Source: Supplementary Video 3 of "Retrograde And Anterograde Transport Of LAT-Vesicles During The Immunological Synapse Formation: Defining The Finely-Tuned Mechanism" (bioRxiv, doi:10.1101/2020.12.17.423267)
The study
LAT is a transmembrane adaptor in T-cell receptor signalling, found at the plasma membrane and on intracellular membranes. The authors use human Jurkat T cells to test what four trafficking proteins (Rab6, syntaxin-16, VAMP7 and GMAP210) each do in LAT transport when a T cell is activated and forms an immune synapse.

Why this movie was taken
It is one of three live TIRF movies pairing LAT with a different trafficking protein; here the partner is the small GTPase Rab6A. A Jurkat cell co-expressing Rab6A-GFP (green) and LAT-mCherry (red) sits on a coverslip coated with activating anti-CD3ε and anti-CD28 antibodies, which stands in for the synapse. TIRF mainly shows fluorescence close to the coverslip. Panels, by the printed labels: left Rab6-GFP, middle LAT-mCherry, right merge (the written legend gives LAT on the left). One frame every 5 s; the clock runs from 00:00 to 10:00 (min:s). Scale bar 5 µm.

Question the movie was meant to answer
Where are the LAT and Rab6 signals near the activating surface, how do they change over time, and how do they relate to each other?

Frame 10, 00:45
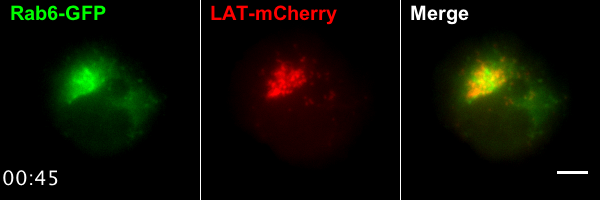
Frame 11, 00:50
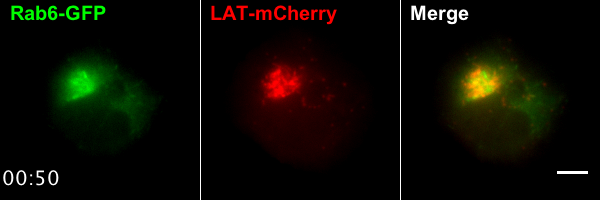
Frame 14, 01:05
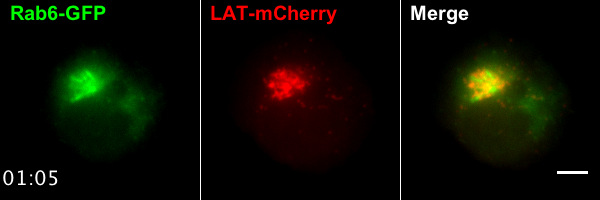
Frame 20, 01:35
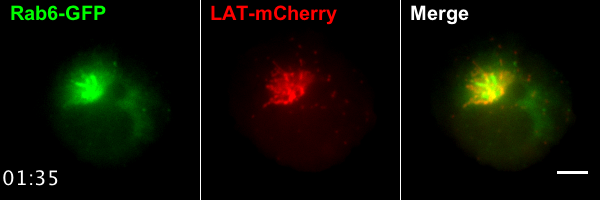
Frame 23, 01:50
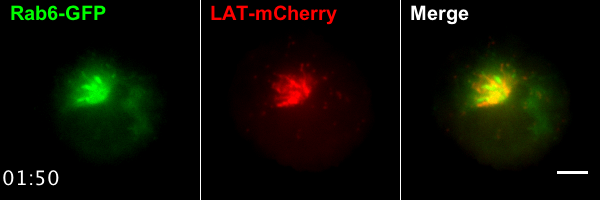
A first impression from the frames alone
Rab6 hub and LAT store swing to and fro as one unit inside a nearly stationary contact. Seen in frames: hub and store jump about 0.6 µm together at 00:45-00:50. They move 0.7-0.9 µm inward at 01:50-01:55 and return by 02:05, then make a larger excursion at 07:25-08:20. Each shift exceeds that of the cell outline, and outlying LAT vesicles mostly stay put. Established: the centrosome is pulled to the synapse by dynein and microtubules, and Golgi and recycling endosomes gather around it. Inference: after docking, the centrosome may oscillate in a motor tug-of-war, carrying both membranes. The 5 s reversals are not explained by the background.

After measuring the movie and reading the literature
T cell's Golgi and LAT store wander together
In one filmed activated T cell, the Golgi region and the internal store of the signalling protein LAT move to and fro together by one to two micrometres beneath a contact that moves less; the cause was not tested, but known wandering of the centrosome at the synapse is the likeliest one.

The cause of this motion cannot be tested here: no centrosome, microtubule or motor is labelled, there is no unactivated control, and my attempt to register to the nucleus failed. What follows is a measured movement in one cell, with an inferred mechanism.

A T cell that meets an activating surface draws its centrosome to the contact, and the Golgi and recycling endosomes come with it. In this movie the Rab6-labelled Golgi and the LAT store around it keep moving. Tracked separately, the two channels take almost identical steps (r=0.95 in x and y). All three excursions named by the first reader are present, but only two of three clearly outrun the contact. Between 01:45 and 02:10 the hub goes out 1.2-1.35 µm and back 1.1-1.2 µm while the LAT footprint moves 0.3 µm or less. Between 07:25 and 08:25 it goes out 1.7-1.8 µm and back 1.6 µm, with the footprint moving about 0.5 µm. Template matching and three thresholds agree. Over the whole movie, outlying LAT vesicles follow only 0.17-0.18 of hub motion, against 1.19 when the hub shift is injected, so stage drift is excluded.

Several measurements cut against the first reading. In the earliest excursion the outline moves 0.8-1.0 µm, and at 00:45-00:50 the vesicles moved with the hub. The outline follows about 0.3 of hub motion and the contact shrinks. Green brightness dips fall on two cited jumps; LAT is nearly undimmed and moves equally, and motion survives between undimmed frames. There is no rhythm above red noise, so wandering is a better word than oscillation.

The GMAP210 cell repeats the coupled wandering. The VAMP7 cell does so only weakly, with hub correlation 0.47/0.35 and 2 of 118 large displacements. One of two is a fair count.

Centrosome wandering is the likeliest cause (about 60%). Actomyosin contraction or nuclear rocking is open (about 28%); a depth effect is less likely (about 9%).

The passages read do not describe hub motion, although Figure 2A prints stills matching part of the second swing. Kim and Maly already model centrosome oscillation parallel to the synapse, with a 15-20 s period faster than the 20-145 s between turning points here. A 2021 review already attributes such oscillation to opposing lateral dynein forces. What is left is a modest new case: Rab6 and LAT membranes moving as one in a Jurkat cell.

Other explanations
1. Actomyosin contraction or cell-body/nuclear rocking pushes the Golgi (about 28%). For: outline follows about 0.3 of hub motion, contact shrinks, and at 9-15 outline moves 0.8-1.0 µm. Against: at 22-27 the hub moves 1.1-1.35 µm and the outline 0.13-0.28 µm. The deciding test, registration to the nucleus, was tried and failed, so this rival is open.
2. Depth, focus or TIRF-angle change appearing as sideways motion (about 9%). For: green dips at frames 11, 24 and 63 and a jump in both channels at 102-103. Against: LAT is nearly undimmed at 11 and 24, template match is 0.89-0.98, and the 90-102 excursion is gradual and precedes that jump. No volume imaging exists to settle it.
3. Stage drift or registration (under 2%): excluded by the vesicle field with positive control over the whole movie.
4. Threshold or saturation artefact (under 2%): three thresholds, two channels.

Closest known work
Nearest: PMC2603019 (Kim and Maly 2009; opened by passages). It states that the killing apparatus can oscillate next to the cell-cell interface and models this by cortical pulling on microtubules, with a 15-20 s period parallel to the synapse, compared with earlier videos. Same: reversing sideways motion within one synapse. Different: modelled centrosome in killer T cells; here Golgi/LAT membranes in Jurkat on antibody-coated glass, slower, with no detectable period. Left as new: only a measurement of Rab6 and LAT membranes moving as one in this setting.
PMC7900162 (review; opened by passages): opposing lateral dynein forces lead to oscillating centrosome movements at the synapse, citing Maskalenko 2020 and Kuhn and Poenie 2002 (neither opened). The reader's tug-of-war is thus in print.
PMC7817182 (opened by passages): Jurkat centrosome polarisation; no docked hub swing in passages read.
PMC2586653 (opened by passages): Jurkat centrosome on activating substrate; killing apparatus structurally associated with Golgi and centrosome.
PMC3459186 (opened by passages) and PMC6608937 (opened by passages): MTOC polarity and dynein recruitment; no oscillation in passages read.

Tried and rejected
Stage drift (positive control recovers the injected shift). Threshold dependence. Periodicity (not above AR(1)). Nearest-neighbour vesicle linking: slopes 0.06-0.18, but biased to small steps, so replaced by field registration with a positive control. Patch tracking of nucleus and Rab6 arc: inconsistent, not used; so registration to the nucleus, which the first reader named as a refuting test, remains undone. Green brightness glitches as sole cause: rejected because LAT moves equally and moves survive between non-dip frames.

